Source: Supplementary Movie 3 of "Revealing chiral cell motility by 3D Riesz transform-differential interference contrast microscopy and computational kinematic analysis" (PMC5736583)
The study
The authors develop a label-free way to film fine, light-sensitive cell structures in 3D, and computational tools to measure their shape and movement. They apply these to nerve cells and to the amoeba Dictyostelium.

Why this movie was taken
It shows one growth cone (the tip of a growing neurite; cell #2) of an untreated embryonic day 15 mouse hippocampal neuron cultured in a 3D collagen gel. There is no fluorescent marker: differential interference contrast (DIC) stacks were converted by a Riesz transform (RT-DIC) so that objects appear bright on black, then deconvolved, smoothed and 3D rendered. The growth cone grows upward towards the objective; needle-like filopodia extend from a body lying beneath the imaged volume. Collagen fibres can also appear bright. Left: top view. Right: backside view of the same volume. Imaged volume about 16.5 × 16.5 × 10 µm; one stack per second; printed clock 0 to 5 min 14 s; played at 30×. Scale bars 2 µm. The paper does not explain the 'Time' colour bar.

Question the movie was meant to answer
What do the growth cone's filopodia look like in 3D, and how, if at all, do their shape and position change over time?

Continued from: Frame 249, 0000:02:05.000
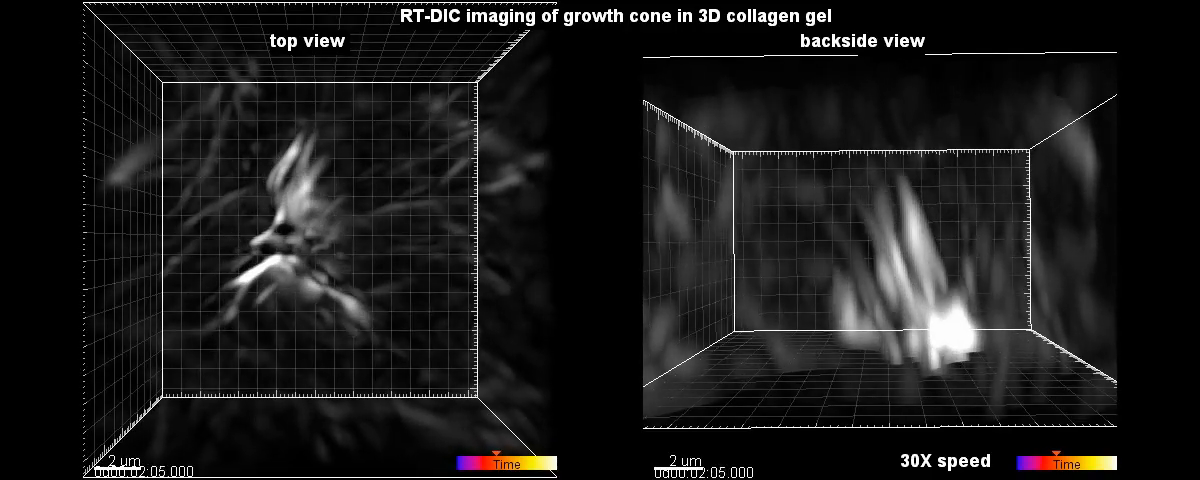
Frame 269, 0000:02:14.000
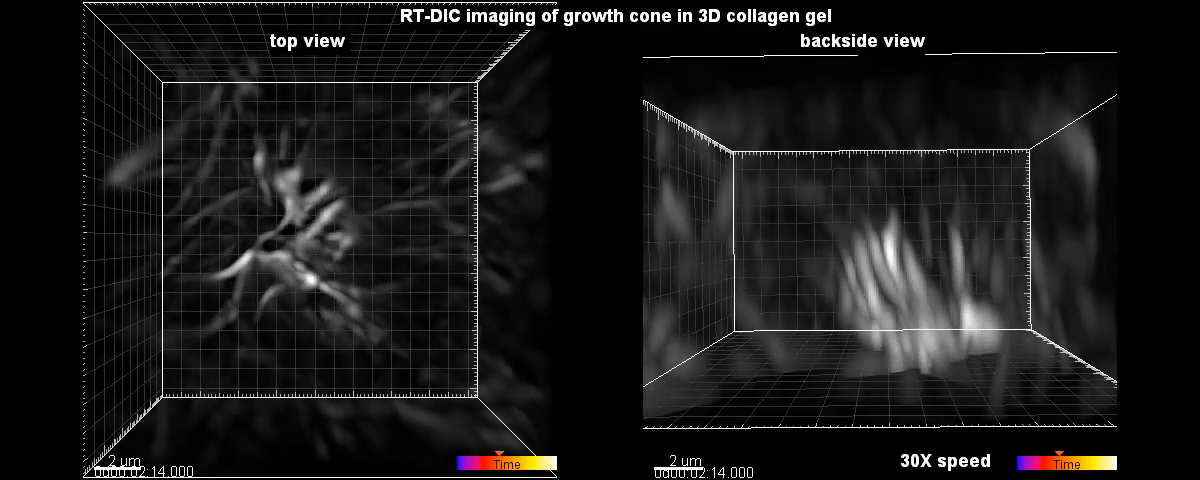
The growth cone is dispersing its mound and spreading its filopodia into a fan. The strongest shaft left by the blade swings away from the others, its tip sweeping perhaps 2 to 3 µm sideways as it becomes more upright. The steady path fits pivoting or sliding at the root, since the upper shaft moves further than its lower end. It then loses contrast from about 130 s and apparent height in the last seconds, through withdrawal or reorientation. The remaining strands resolve into about half a dozen slender, nearly parallel filopodia of similar height, which fits crowded actin bundles separating more readily than all growing anew.

At the root, the mound shrinks slowly, then fades rapidly after 130 s into a low, dim mass, so I gave its persistence too much weight as evidence for the body emerging. From above, the diffuse patch opens into short, outward-pointing fingers, and the arch thins into beaded limbs that still join. This favours converged filopodial roots now drawing apart, though a veil retracting between them could look similar.

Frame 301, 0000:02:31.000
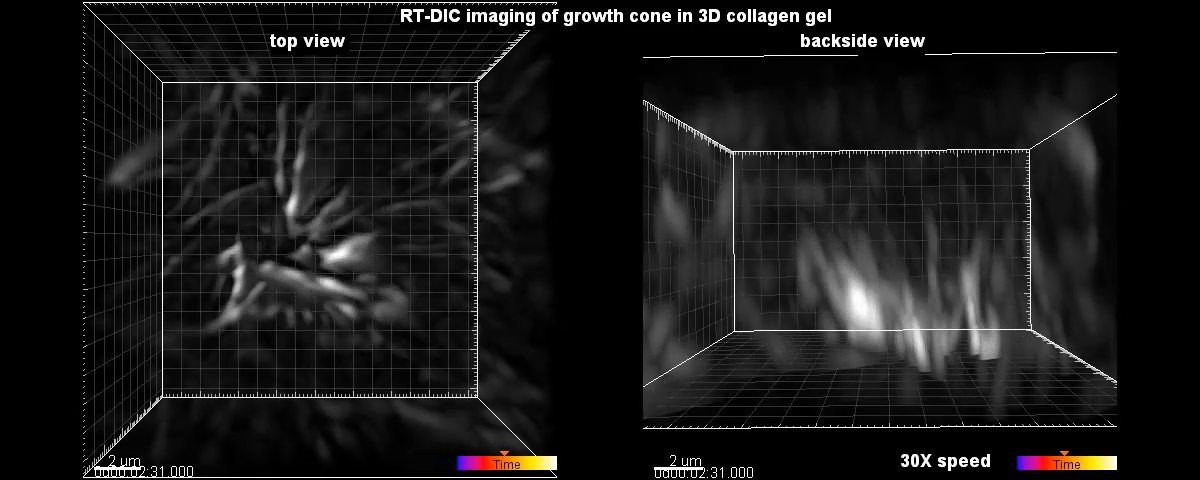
The growth cone is gathering its fan of slender filopodia into thicker processes while sending two long ones out from the opposite side of the base. In side view, the neighbouring strands merge from about 142 s into a stout wedge that bulks up low down without rising. From above, the matching short fingers converge, which suggests zipping of actin bundles or a veil filling the gaps; overlap could mimic either.

The central upright filopodium rises slightly by 140 s, then thins and loses its upper part by 148 s. A new long process gains nearly 2 µm of reach by 140 s, fast enough that tilting probably contributes. It then separates from a neighbour and both swing the same way, as pivoting roots would.

The mound's remnant narrows into a shaft by 140 s, then splits, favouring converged roots over an emerging body. The probable collagen stays put.

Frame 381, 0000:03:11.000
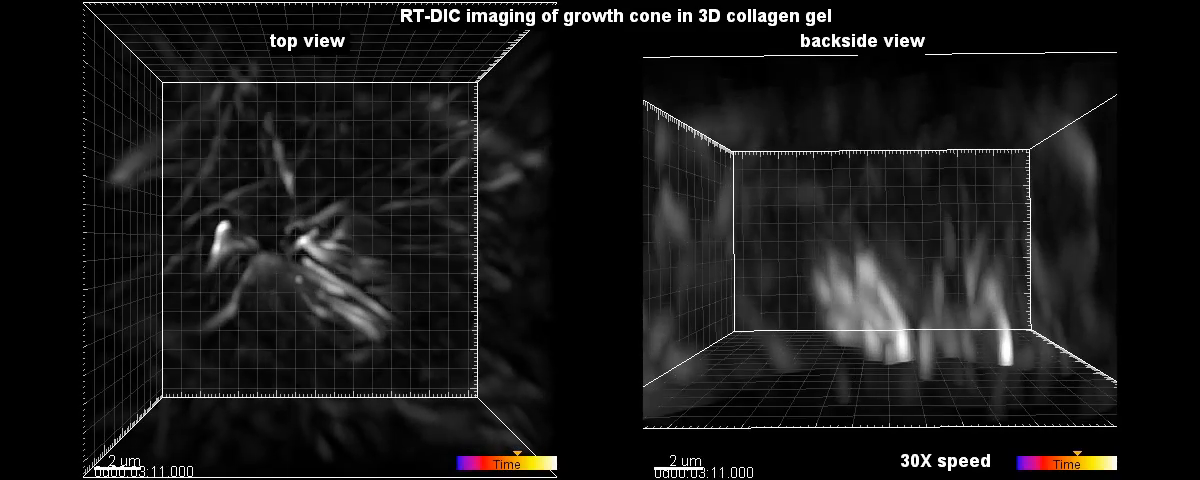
The growth cone is sweeping a filopodium widely around its base, then folding and withdrawing others within tens of seconds. In side view a faint central shaft, already tall at 151 s, thickens and leans over by 156 s without growing much. From above, the outer half of one of the two long filopodia swings about 100° past its neighbour between about 154 and 170 s, then swings back by about 181 s. At some 7° per second this is a pivot at a kink, not growth, and the neighbour forms the other limb of the right angle. Other growth cone filopodia circle at a similar rate, about one turn a minute (PMC8960877). The neighbour fades by 178 s, leaving one thin remnant.

On the flank, another process reaches outward by about 2 µm while lying low at 176 s. By 184 s it is hooked and its reach is lost as a shaft stands up there, suggesting buckling. In other cells, twist building up in the actin core can buckle filopodia (PMC8960877); meeting a fibre is also possible.

The wedge splits within 5 s, so any zipping was brief. Its strands later align into a parallel array, perhaps through realigned roots, while nearby probable collagen stays put.

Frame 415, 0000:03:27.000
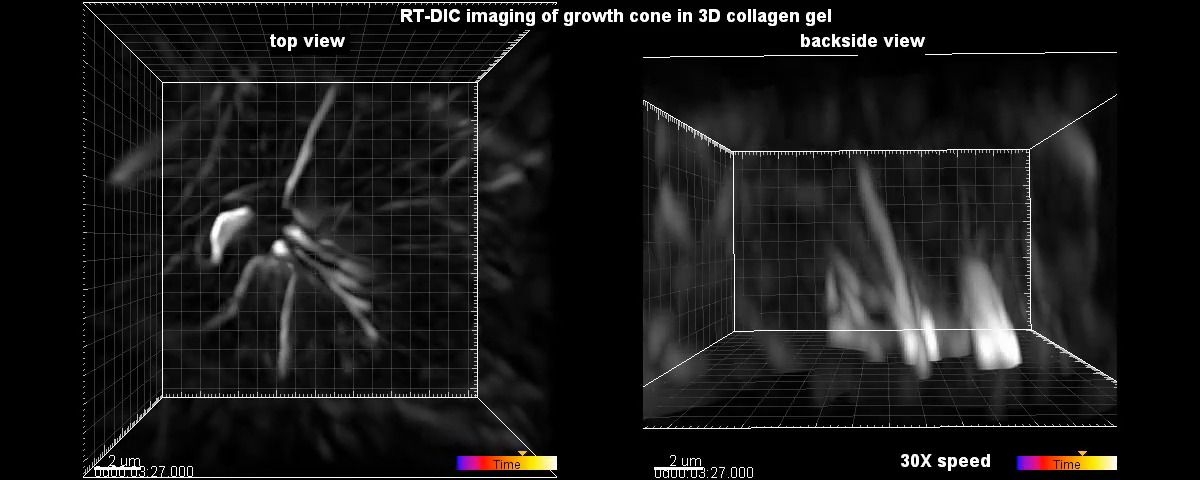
The growth cone is whipping one very long filopodium across to a new direction while the parallel array beside it thins. The thin remnant is nearly invisible at 202 s. At 203 s a bright, curved shaft stands at its root, its outer part still trailing toward the remnant's old direction; by 204 s it is straight, turned about 25 to 30° from above, and its lean in side view has reversed. This path shows an existing filopodium swinging and straightening within about 2 s, and makes growth of several micrometres unnecessary. A sudden release of stored bending or twist could drive it, or a push at the root. Because each volume takes up to a second to record, the curve at 203 s may be partly the sweep itself. It then thickens without much further gain.

Beside its root, a short upright process strengthens, and another reaches outward on the opposite side from about 196 s, still lengthening at 207 s; here tip assembly may contribute.

The hooked flank process broadens into a curved slab at roughly constant height. Its two legs, distinct from about 197 s, fill together by 207 s, suggesting bundling or a veil between shafts; overlap could mimic either. Nearby probable collagen stays put, so these rearrangements still show no visible pull on the gel.

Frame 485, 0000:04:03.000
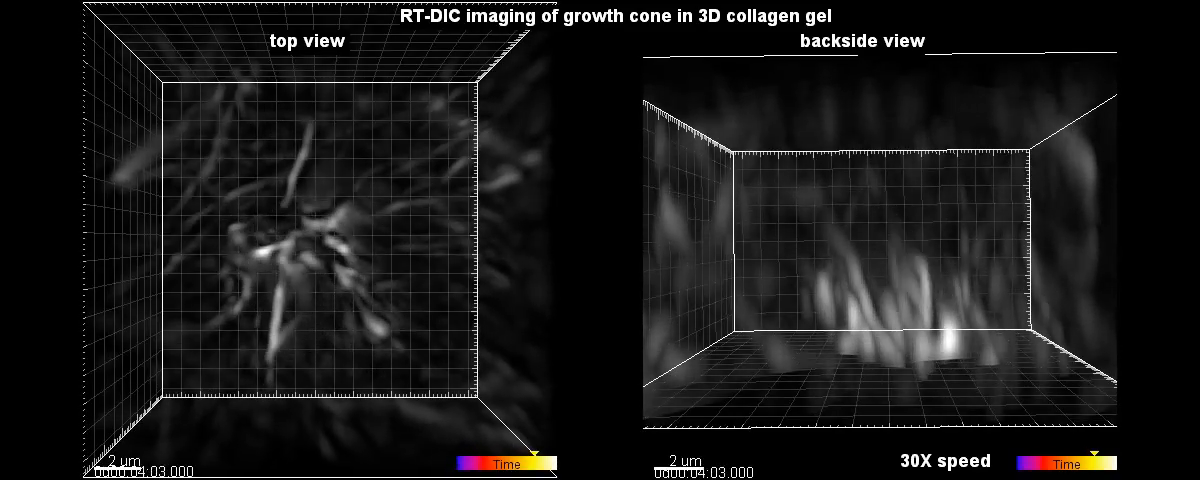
The growth cone is swinging its tallest filopodium down and back while opening the slab into slender parts. The very long shaft loses most of its height by 214 s but keeps its reach from above until about 220 s, so it first lowers rather than withdraws. It then turns back toward the old remnant's direction and fades by 225 s. From about 233 s it brightens there and swings about 30° again, regaining its earlier line by about 241 s, though shorter and apparently separated from its root. Pivoting back and forth marks it as a filopodium, not a collagen fibre, and shows how far its contrast depends on orientation or thinning.

The slab thins within 7 s into a slanted, taller needle, while from above it spreads into a hollow patch and then an arch. A veil draining between actin bundles, or overlapped filopodia separating, would explain this. The needle fades, but its broad foot lasts until about 236 s. By 243 s the foot is nearly gone and a compact mass stands nearer the centre, perhaps from roots converging.

The array dims as a whole around 225 to 230 s while nearby probable collagen does not, suggesting reorientation or thinning of the filopodia themselves. Several then regain contrast without regaining the lost height.

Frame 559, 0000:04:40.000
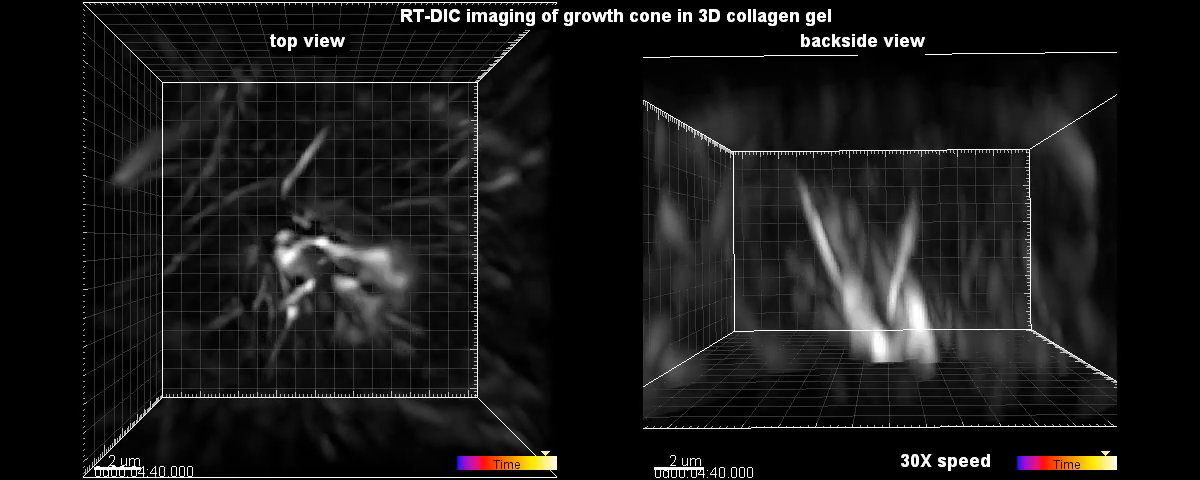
The growth cone is trading its crowded array for two long, diverging filopodia on stout roots. The slender strands first lean together and gain contrast until about 255 s, then give way to fewer, thicker shafts by 261 s. A tall central spire stands up by about 266 s, its lower end fading above the thick root, while a second upright shaft on the flank is lost by 268 s. By 280 s a V has opened. The spire tilts outward to make one arm; the other resolves from about 276 s out of hazy strands that already stood nearly as high. The array ends roughly 3 µm taller than at 243 s, but in several short steps, so swinging, straightening or regained contrast fits better than steady tip assembly.

The low masses strengthen together and converge from three to two. From above, the arch and radiating strands close into a broad, lobed patch, suggesting gathered actin roots, a veil or partial emergence of the hidden body.

The isolated straight filopodium persists through all this and turns only about 5 to 10° further, so it has largely settled after its earlier swings, perhaps because its tip or shaft has found a hold.

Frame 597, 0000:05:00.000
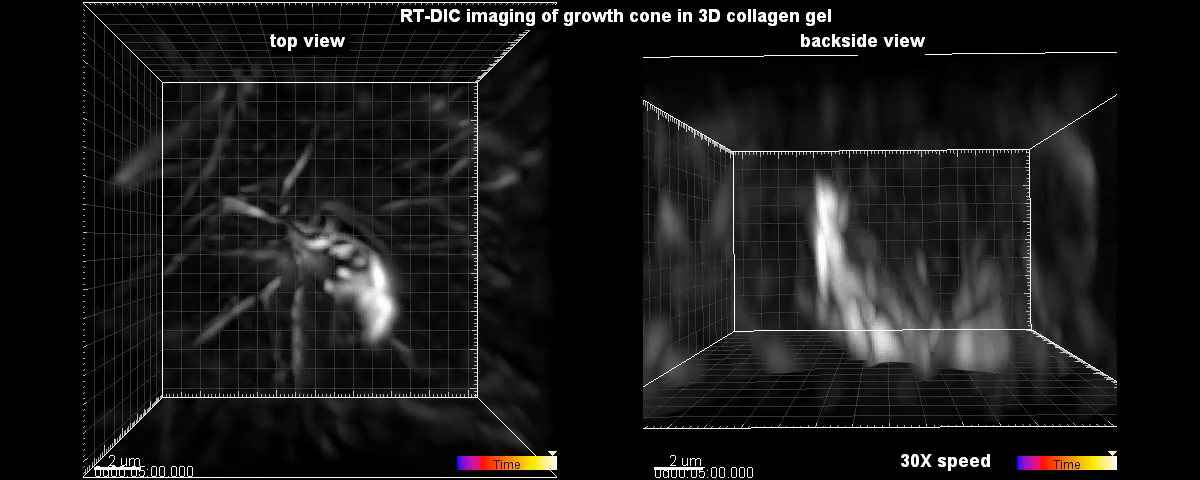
The growth cone is polarising its array: it gathers bulk into one upright column on one flank while spreading thin filopodia from a hub on the other. The V closes within about 3 s as one arm tips further outward and fades, far too fast for ordinary retraction, so my pair of long filopodia was only a passing alignment. The other arm dips by perhaps 1 µm, then steepens, thickens and regains its height by 300 s. That fits bundling or a veil folding onto a pivoting shaft rather than net growth.

From above, the broad patch condenses into a thick crescent as its flank root fades, giving little support to the body emerging. Outward filopodia become distinct from about 289 s, matching new low masses in side view. One about 3 µm long appears after 294 s, probably partly by tilting into view.

The isolated filopodium loses perhaps 1 µm of reach while holding its direction, which fits slow withdrawal, or tilting out of the plane seen from above.

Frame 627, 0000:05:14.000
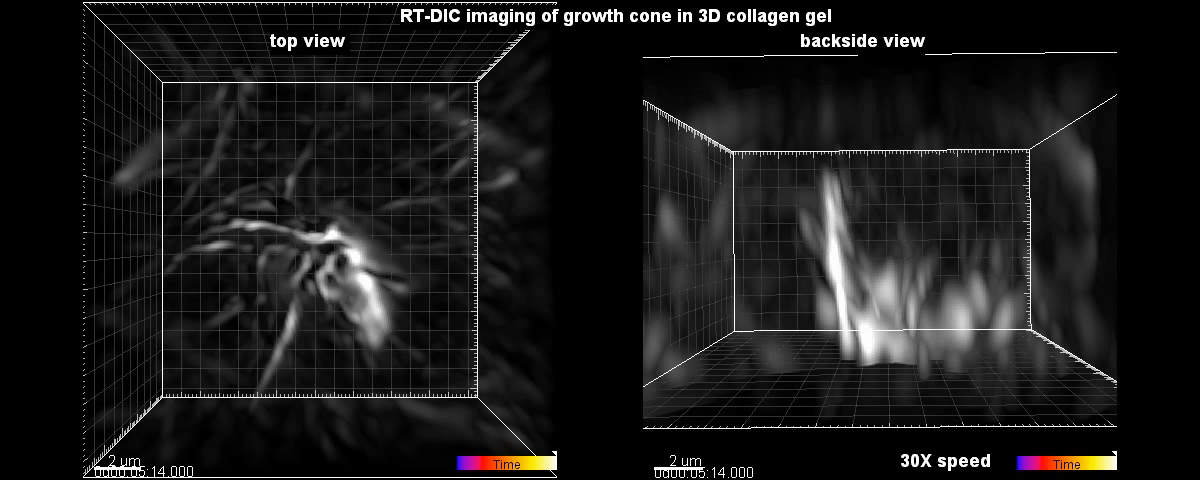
The growth cone is unbundling its upright column while reorganising the thin filopodia at its hub. The column slims into one needle by 309 s with little change in height, as an outer side shaft splits off and the link to the inner root opens. A veil draining between actin bundles, or overlapped shafts separating, fits this, so the bundling I proposed was brief at most.

A short shaft strengthens low down and a mid-height process appears by 307 s. On the other flank a haze rises until about 311 s, then breaks into separate lobes within 3 s, which again argues against a rising body. From above, the hub's stout filopodium frays into slender, curved strands that join the crescent in an arc. A neighbouring filopodium takes a new direction, its tip about 2 µm to the side within the last 3 s, suggesting root pivoting or replacement.

To the end, then, this untreated growth cone keeps reshaping its array over seconds. The nearby probable collagen has crept by only a few tenths of a micrometre over the whole time, largely in one direction, so it gives no clear sign of a pull.

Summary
The growth cone explores the gel with filopodia rising from a body hidden below. From other work, tip actin assembly, rearward flow and forces at the root or within the actin core set each filopodium's length and direction; this unlabelled movie shows only the outcome.

At 0 s a diverging array surrounds one long filopodium, straight from above but bent in side view. It straightens by about 14 s, and by 39 s a few stout shafts dominate. These disperse from about 42 s, while a central leaf forms (57 s), rises as a blade (68 s), curls (78 s) and reopens as a spire (91 to 96 s). The spire splits by 125 s, leaving a fan by 134 s. One filopodium's outer half sweeps through about 100° and back (154 to 181 s), and the array becomes lower and more parallel by 191 s. A very long filopodium whips into a new direction at 203 to 204 s, swings back and fades by 225 s, and swings across again by 241 s. A V opens by 280 s and closes within seconds; a column forms by 300 s and thins to a needle by 309 s. Nearby probable collagen creeps by only a few tenths of a micrometre, mostly in one direction, and shows no clear pull.

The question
In 3D the filopodia are mostly tapered needles diverging from a crowded root, sometimes curved, forked or merged into blades (0, 39 and 96 s). Their shape and position change greatly within seconds: straightening by 14 s, curling and reopening from 68 to 96 s, sideways sweeping by 134 s and again from 154 to 181 s, hooking at 184 s and whipping at 203 s. Individual filopodia pivot both ways, and the array as a whole shows no clear net rotation from above. The movie answers clearly that the array is dynamic, but only partly how individual filopodia behave. Crowding, axial blur and contrast that may depend on orientation confuse growth with tilting, and merging with overlap. Several of my readings were reversed for this reason, so true growth and retraction rates, and the fate of most filopodia, remain unresolved.

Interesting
Filopodia search by pivoting more than by growing. The very long one changes direction by nearly 30° within about 2 s at 203 s and again more slowly from 233 to 241 s; another sweeps about 100° in 15 s. That sweep, some 7° per second, resembles the roughly one turn per minute reported for growth cone filopodia, and depleting myosin V or X slows such turning in a breast cancer cell line (PMC8960877). A flexible, cofilin-rich base is another candidate (PMC9068697). Good confidence in the pivoting, low in its motor. Test: faster 3D imaging with membrane and F-actin labels, with myosin V or cofilin perturbed. The authors' velocity map of this same cell is dominated by rearward axial motion, which fits actin flowing back while the array persists.

Shafts repeatedly merge and separate, and a dim sheet spans the blade (57 to 96 s). Reversible bundling or a short-lived veil would make filopodia and veils interchangeable. Low to moderate confidence, since overlap can mimic both. Test: super-resolved membrane and fascin imaging, with Arp2/3 inhibition to remove veils.

The crowded array ends about 2 µm to the side of its starting place (0 versus 314 s), about ten times the creep of nearby probable collagen. The growth cone may shift its protrusive site with weak traction. Low confidence: the body is hidden, different roots may simply dominate, and slow drift could explain the creep. Test: image the whole growth cone with labelled collagen or beads for traction mapping.

